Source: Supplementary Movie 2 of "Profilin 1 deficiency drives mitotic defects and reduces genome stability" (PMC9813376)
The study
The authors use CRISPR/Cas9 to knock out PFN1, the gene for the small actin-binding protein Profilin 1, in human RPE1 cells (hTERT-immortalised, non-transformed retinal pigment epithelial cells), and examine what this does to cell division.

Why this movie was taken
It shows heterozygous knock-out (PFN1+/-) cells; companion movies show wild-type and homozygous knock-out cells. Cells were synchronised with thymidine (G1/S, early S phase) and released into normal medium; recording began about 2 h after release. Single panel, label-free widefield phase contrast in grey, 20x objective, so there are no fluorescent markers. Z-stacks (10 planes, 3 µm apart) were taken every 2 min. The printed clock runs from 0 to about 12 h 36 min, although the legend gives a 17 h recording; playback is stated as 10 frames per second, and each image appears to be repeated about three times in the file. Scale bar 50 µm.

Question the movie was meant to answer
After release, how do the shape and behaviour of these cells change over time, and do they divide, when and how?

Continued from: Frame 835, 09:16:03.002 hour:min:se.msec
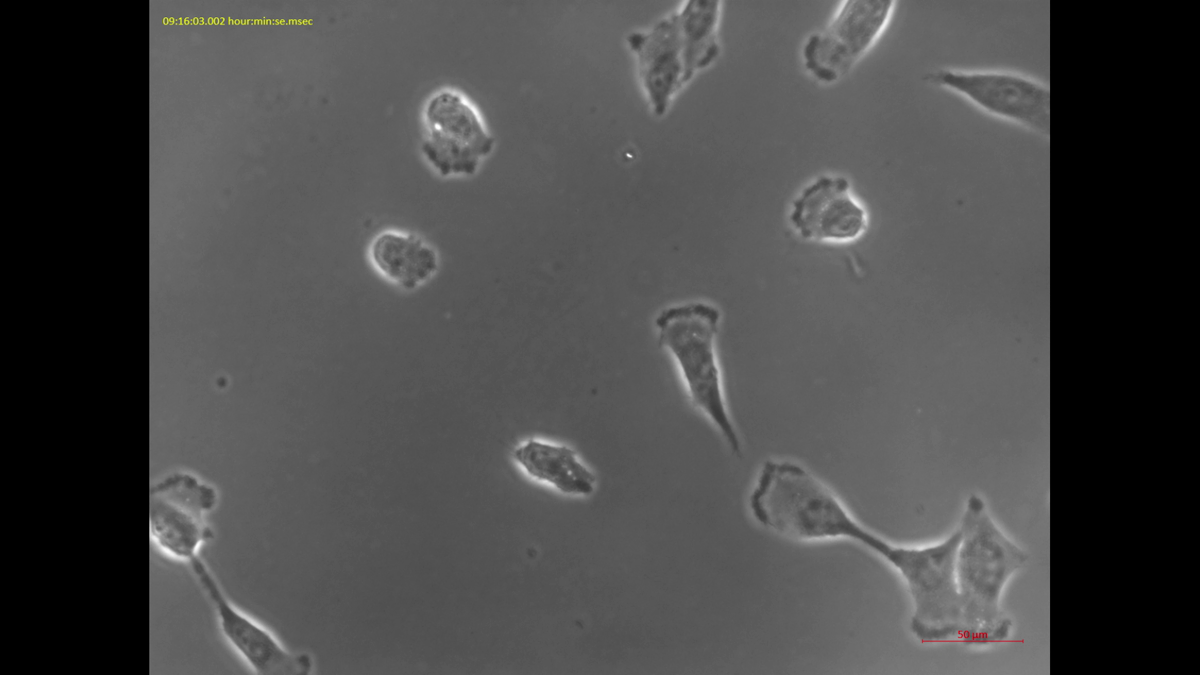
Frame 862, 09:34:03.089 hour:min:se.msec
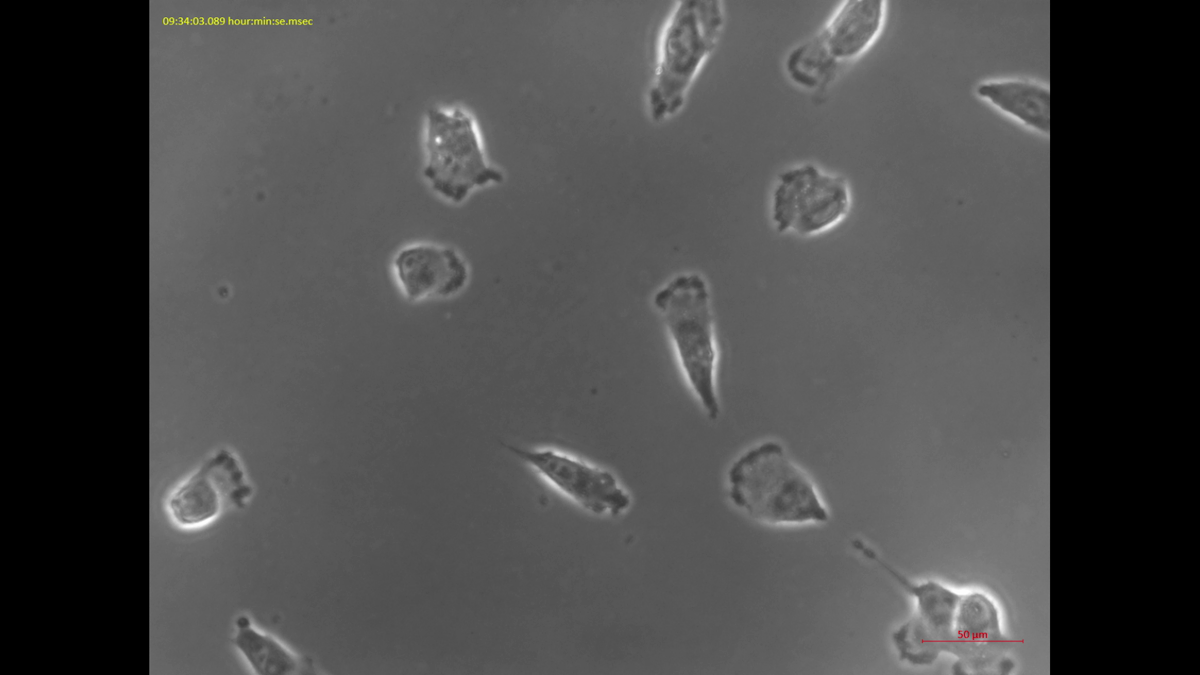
The second dividing PFN1+/- cell completes separation between 9:32 and 9:34, about 80 min after its furrow and somewhat sooner than the first division. The free daughter keeps a ruffled lamellipodium leading away while the bridge thins steadily to a thread with small swellings. After the break, its rear quickly shortens to a blunt point, whereas most of the thread stays with the sister as a beaded process of roughly 40 µm. The cut or tear therefore probably lay toward the free daughter's end. Traction clearly stretched the bridge, but stretching need not have cut it: in HeLa cells, bridge tension delays ESCRT-driven abscission, although traction alone can split some cells (PMC9730121). Both routes remain possible, and the beads need a marker to identify a midbody.

The sister's neighbour, having withdrawn its upper process by about 9:20, is rounder and strongly haloed by 9:34. A nucleus with a nucleolus still shows, so this is recoil or, at most, early rounding. The field-edge pair also parts by 9:24, and both cells retract their tails; with no furrow seen there, its origin is unknown.

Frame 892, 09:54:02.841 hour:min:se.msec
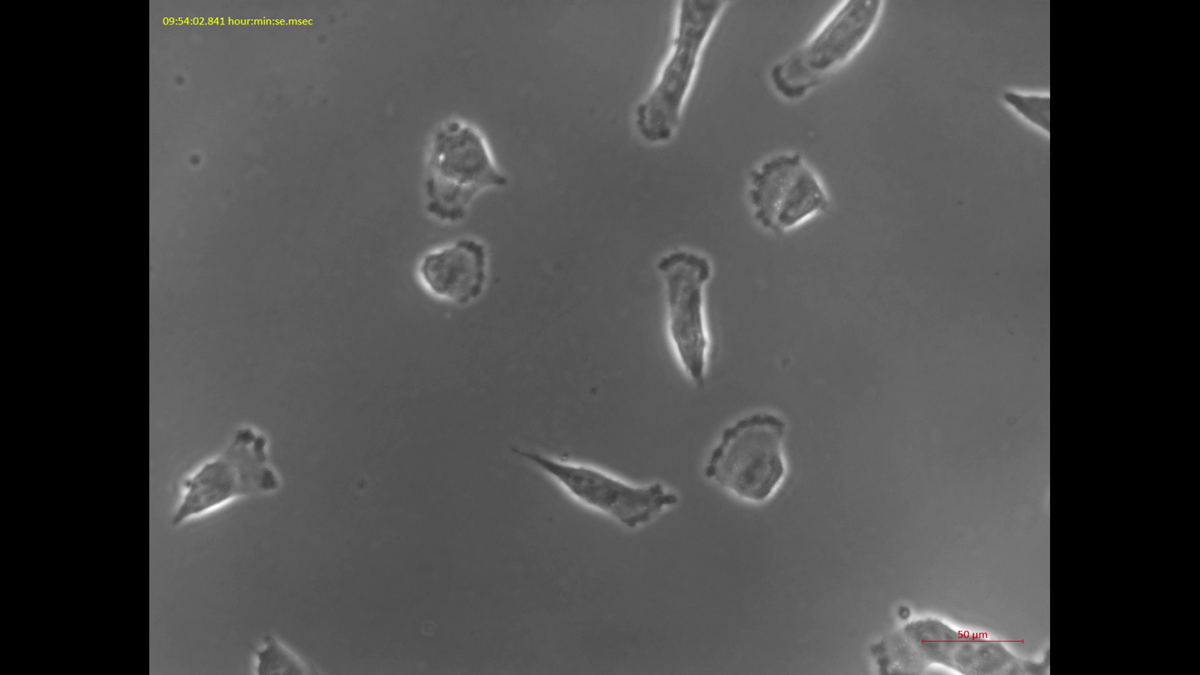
The separated PFN1+/- daughters return to ordinary migratory interphase, and no new cell furrows by about 11.9 h after release. The sister's beaded thread collapses within 4 min of the last view, from roughly 40 µm to a stub of about 10 µm, as expected for a membrane process that has lost its tension. A small dense knob stays beside the sister through 9:54. It could be a midbody remnant or simply gathered cytoplasm, and no marker distinguishes them.

The free daughter absorbs its pointed rear by about 9:44 and becomes a fan, with a broad scalloped lamellipodium ahead of a nucleus near the rear. Sustained ruffling soon after division suggests that the remaining Profilin 1, or profilin-independent assembly, still supports protrusion.

The sister's haloed neighbour flattens and elongates without furrowing. Its visible nucleus and lost anchor fit recoil; in other cells partial loss of adhesion is enough to round an interphase cell (PMC10165398). A failed attempt at mitotic rounding would look much the same. The compact cell at the opposite edge likewise spreads and grows a tail, while another extends and then withdraws its rear.

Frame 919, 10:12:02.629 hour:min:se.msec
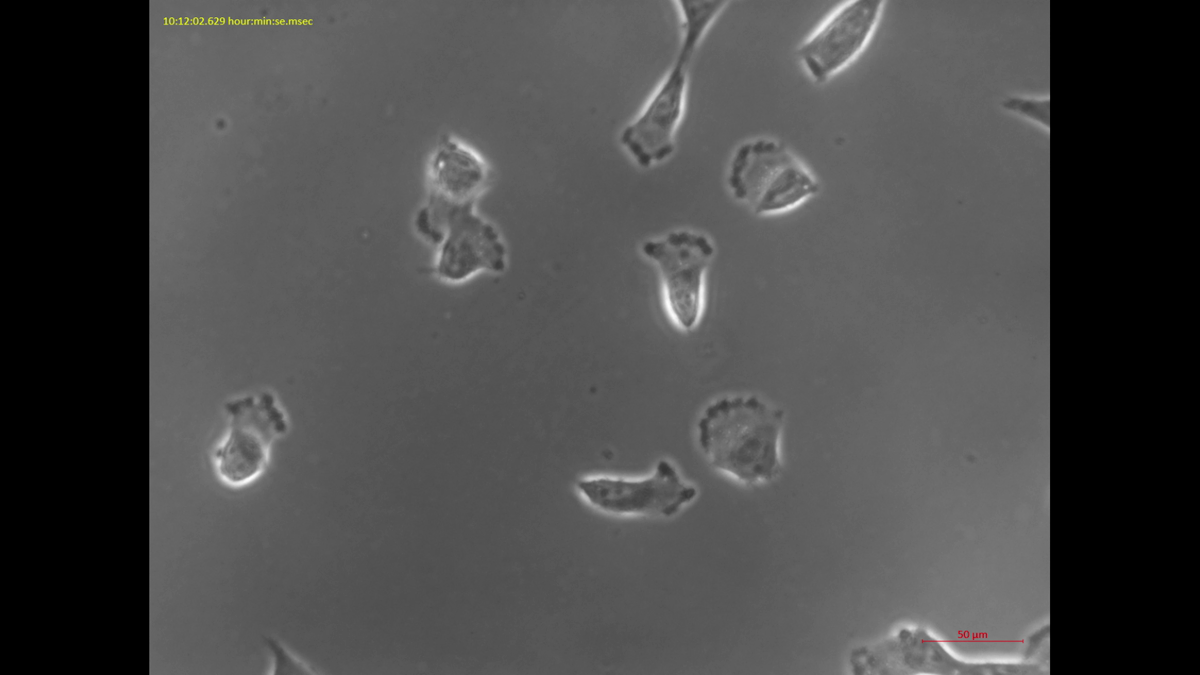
These PFN1+/- cells spend the interval in contractile migration, with no furrow visible about 12.2 h after release. The polarised cell near the centre shows the cycle best: it stretches to about 75 µm behind a ruffled front until 10:02, then its rear snaps forward roughly 25 µm by 10:06, becoming blunt and haloed while the front hardly moves. Slow extension followed by fast recoil suggests that tension builds until rear adhesions give way, with myosin probably helping. The spindle-shaped cell loses its tail likewise by 10:10, and a third, freed by 9:58, has a rounded rear by 10:12. All keep ruffled fronts, so this is not mitotic rounding.

Two small cells make contact by about 10:02 and then overlap. The upper one loses its side spike and becomes rounder by 10:10. Early mitosis is possible, but it stays tethered to its neighbour, so recoil is equally plausible.

At the field edge, a long body narrows to a waist without visible rounding; stretching of one cell or two joined cells remain possible.

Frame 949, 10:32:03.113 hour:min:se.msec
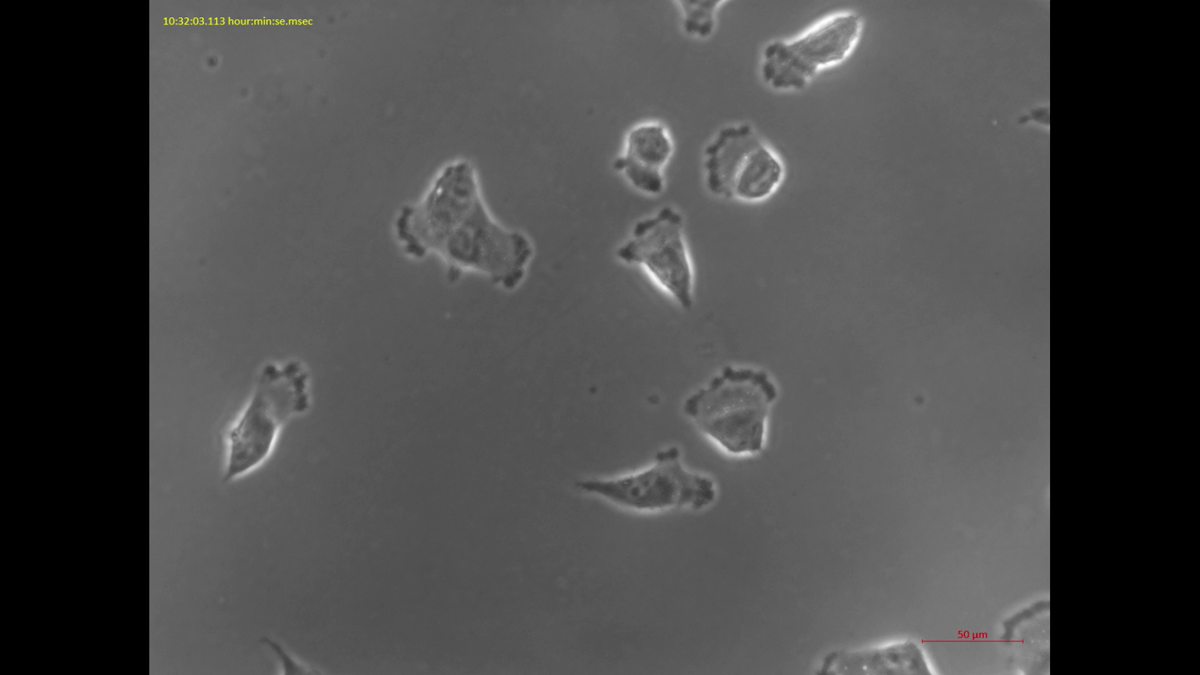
The field-edge PFN1+/- body with the waist proves to be two joined parts that now come apart, about 12.5 h after release. The link thins to a thread by 10:26 and is gone by 10:30. The freed body, with what looks like its own nucleus, shortens into a small, haloed cell with a dark ruffled or blebbing pole, while the other part keeps a ruffled front at the edge. Release of stored tension explains this recoil better than mitotic rounding. With no furrow seen, the two could be late daughters or neighbours that had touched.

The polarised cell below it repeats its stick-slip cycle: a pointed tail regrows by 10:16, snaps forward between 10:22 and 10:26, and is growing again by 10:30. Two recoils about 20 min apart suggest that its rear adhesions repeatedly reform and fail.

The upper cell of the overlapping pair flattens without furrowing, so early mitosis now looks unlikely. Their shared outline fits overlap, though fusion is not excluded.

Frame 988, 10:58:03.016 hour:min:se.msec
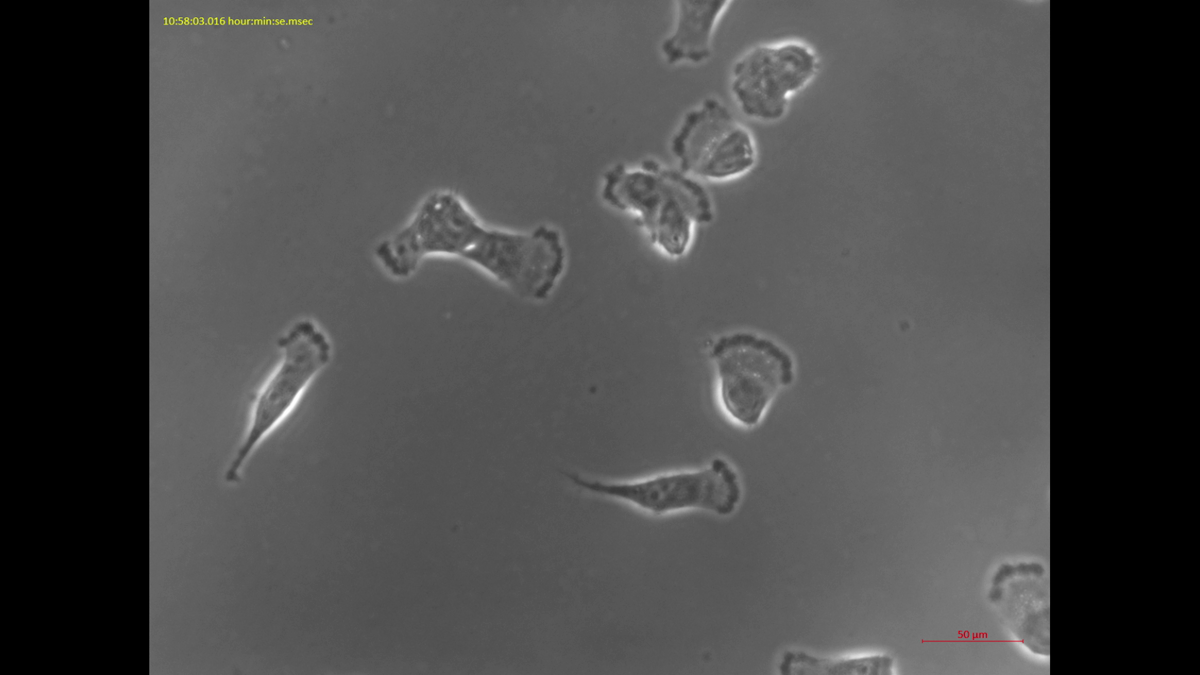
The overlapping PFN1+/- pair now starts to pull apart, about 13 h after release. Its opposing ruffled fronts advance in different directions, and from 10:46 the shared body narrows between them into a waist with a bright boundary by 10:58. This favours two adhering cells over fusion, although they are still joined.

The polarised cell's front runs into the small freed cell by 10:40 and pushes past its side, so their bodies overlap by 10:54, each probably with its own nucleus. Its tail snaps forward again between 10:52 and 10:54, a third recoil roughly 30 min after the last, so rear adhesion keeps lagging behind protrusion. The small cell, round and haloed for about 20 min after its link broke, spreads and ruffles from 10:50 without furrowing. Recoil fits its ruffled pole best, though nothing marks its cell-cycle stage.

The spindle-shaped cell is in the loading phase of this cycle: its front advances about 20 µm while its tail tip stays anchored. The elongated upper cell shortens but keeps a ruffled edge. No cell visibly rounds for mitosis or furrows.

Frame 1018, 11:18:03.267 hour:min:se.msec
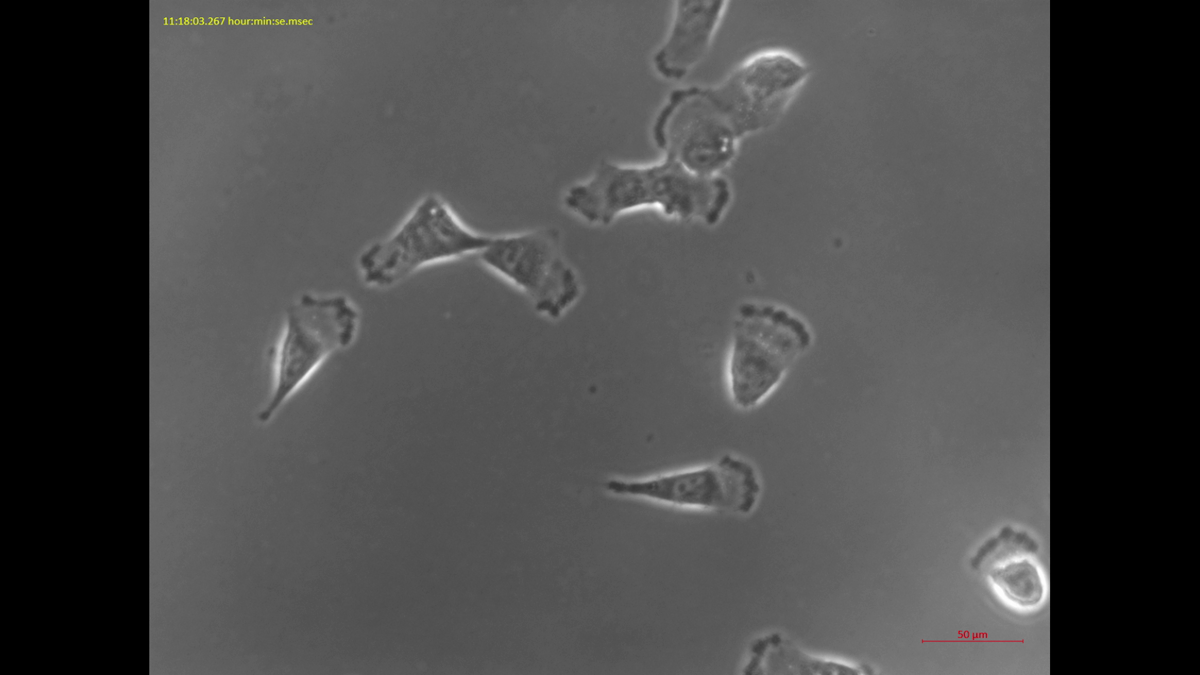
These PFN1+/- cells keep cycling between protrusion, rear recoil and contact about 13.3 h after release, without visible furrowing. The overlapping pair keeps pulling apart: its waist narrows to a thin neck between opposing ruffled fronts, which further favours two adhering cells, though they remain joined. The front-to-side collision now repeats this geometry, as the overlapped bodies realign into one roughly 80 µm form with opposed fronts and probably two nuclei. Contact without prior rounding can thus mimic late cytokinesis.

The leftmost spindle-shaped cell releases its stored tension between 11:04 and 11:06. Its rear recoils roughly 40 µm, becomes thick and haloed, and has a new tail by 11:12. The lower polarised cell retracts its tail about 20 µm by 11:16.

The compact upper cell spreads a thin sheet onto its neighbour. An elongated cell at the field edge rounds up behind its lamellipodium from 11:12 and is strongly haloed by 11:16. The intact front and visible nucleus favour rear recoil, but a partial start to mitotic rounding is possible.

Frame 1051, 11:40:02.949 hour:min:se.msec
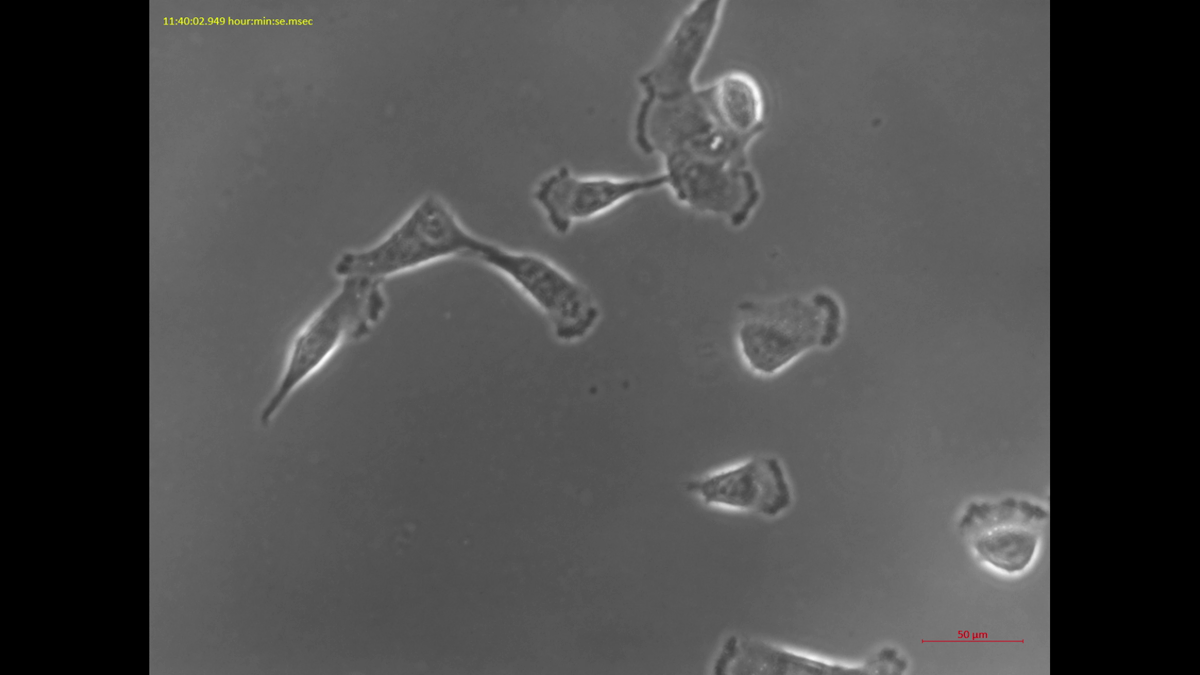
The collided PFN1+/- pair now pulls apart about 13.7 h after release, supporting contact rather than cytokinesis. The shared body pinches by 11:26 and is reduced to a tapered tail by 11:40, as the freed side crawls away behind a ruffled front while its partner adheres beneath the cluster. The other pair also stretches its neck but stays joined.

The lower polarised cell keeps pulling in its rear, in steps totalling about 20 to 25 µm between 11:18 and 11:26, then starts a new tail. The fan-shaped cell turns more gradually: its ruffling, first spread along the whole front, concentrates on one flank by 11:40, probably as actin assembly becomes focused there.

The field-edge cell stays round and strongly haloed from 11:12 to about 11:36, as long as the divided cells took from rounding to furrow and much longer than the tail snaps. Yet it keeps a nucleus and a lamellipodium, never becomes spherical, and is flattening by 11:40. This is prolonged recoil or an incomplete attempt at rounding. A cluster cell loses its pointed end and becomes rounded and haloed between 11:36 and 11:40, raising the same two possibilities. The spindle-shaped cell meets a neighbour and its front deflects while its tail stays anchored. No furrow appears.

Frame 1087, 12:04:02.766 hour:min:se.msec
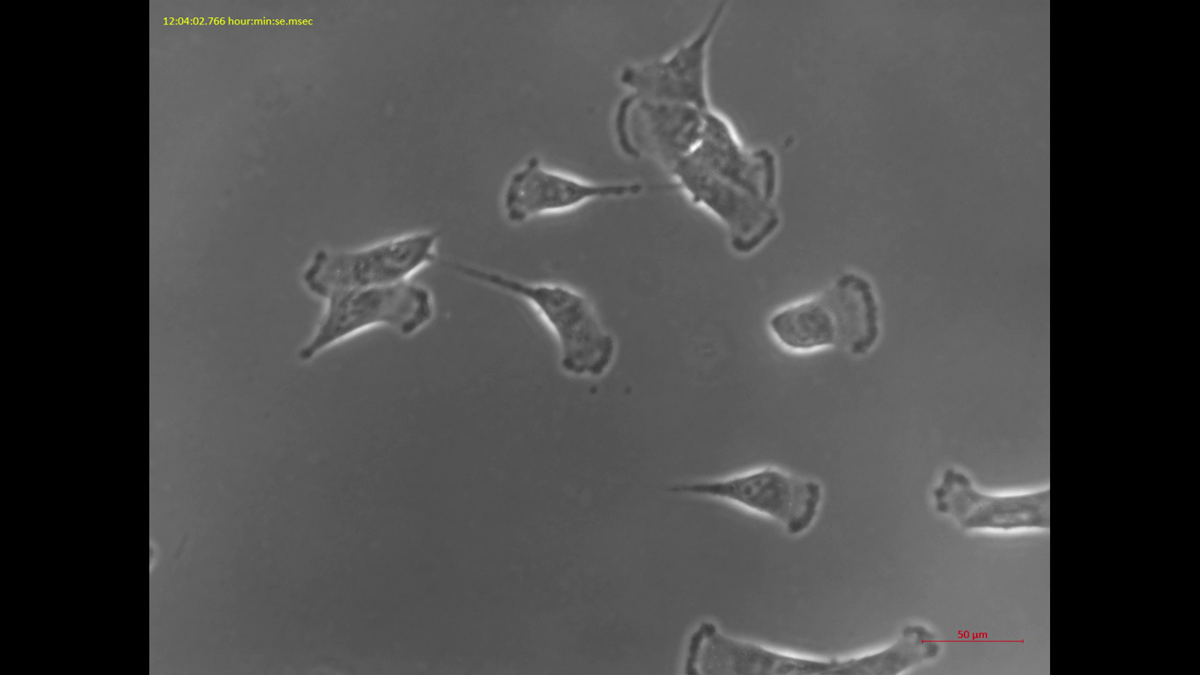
These PFN1+/- cells remain in migratory interphase about 14.1 h after release, and no cell furrows. The haloed cluster cell stays round until 11:48, then flattens from 11:52 and extends along its neighbour, each with its own ruffled front. It therefore did not divide; contractile recoil explains this most simply, but an aborted attempt at mitotic rounding cannot be told apart without a chromatin marker. The field-edge cell likewise finishes flattening and elongates.

The two separating contacts are now nearly lost. The neck of the overlapping pair thins to a faint thread, and the cell leaving the cluster draws its tail into one as its front advances about 15 µm. Neither has visibly recoiled, so final release is not certain.

The spindle-shaped cell snaps its rear forward roughly 35 µm between 11:44 and 11:48, then regrows a tail by 11:56 beneath its neighbour. The lower polarised cell is still loading, with its front advancing and its tail anchored. The fan-shaped cell completes its turn: its rear retracts behind the nucleus while ruffling persists on the chosen flank, as expected when protrusion and probable myosin contraction segregate to opposite ends.

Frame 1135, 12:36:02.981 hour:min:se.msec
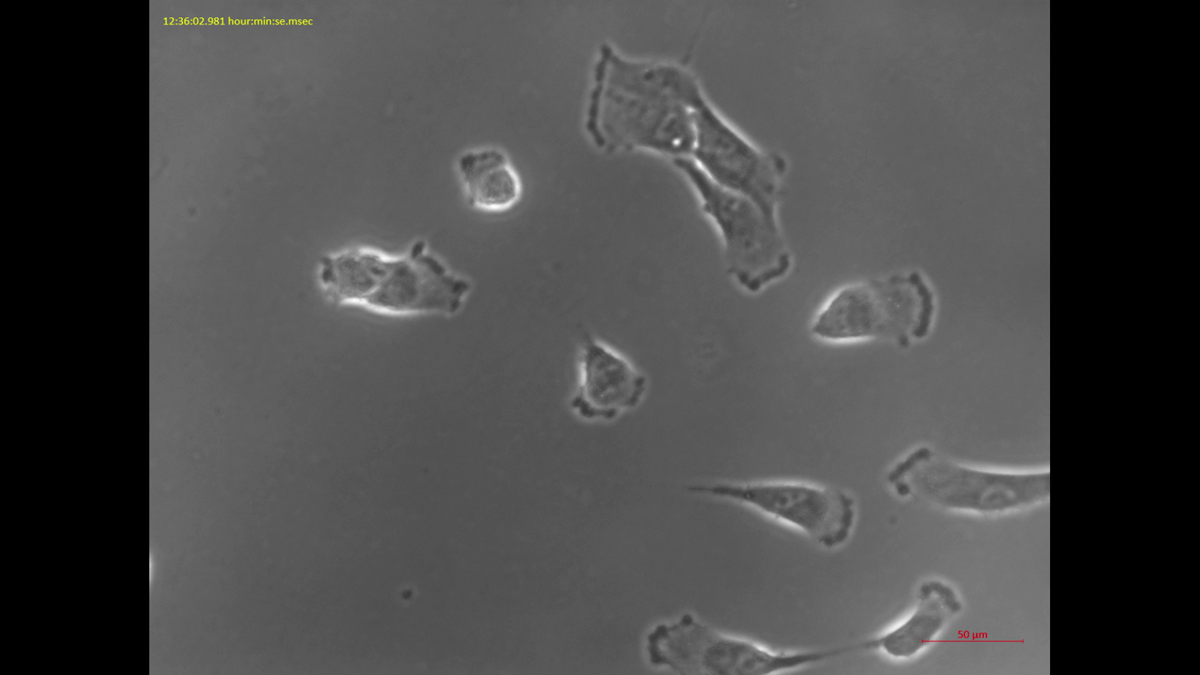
The PFN1+/- cells end the movie releasing their last contacts and still migrating about 14.6 h after release, with no new furrow. Both threads flagged last time fail by 12:10. The cell leaving its overlapping partner shortens by roughly 45 µm, and the one leaving the cluster recoils, then becomes small and haloed by 12:24. It keeps a ruffled front and an internal outline to 12:36, so recoil is likelier than early mitosis, but a partial attempt at rounding is possible and the movie stops before this is settled. The lower cell of the left pair loses its tail by 12:32, and both partners become thicker, with their boundary visible.

The long field-edge body narrows to a thread by 12:36, with a ruffled front at each end. No rounding was seen, so contact or late sisters remain possible.

Overall, both observed divisions rounded, furrowed and separated, though separation took about 80 min or more. Cells with one PFN1 copy can therefore divide. Yet several others rounded partly and flattened again, and none furrowed after the second division, so how many failed to enter or complete mitosis is unknown.

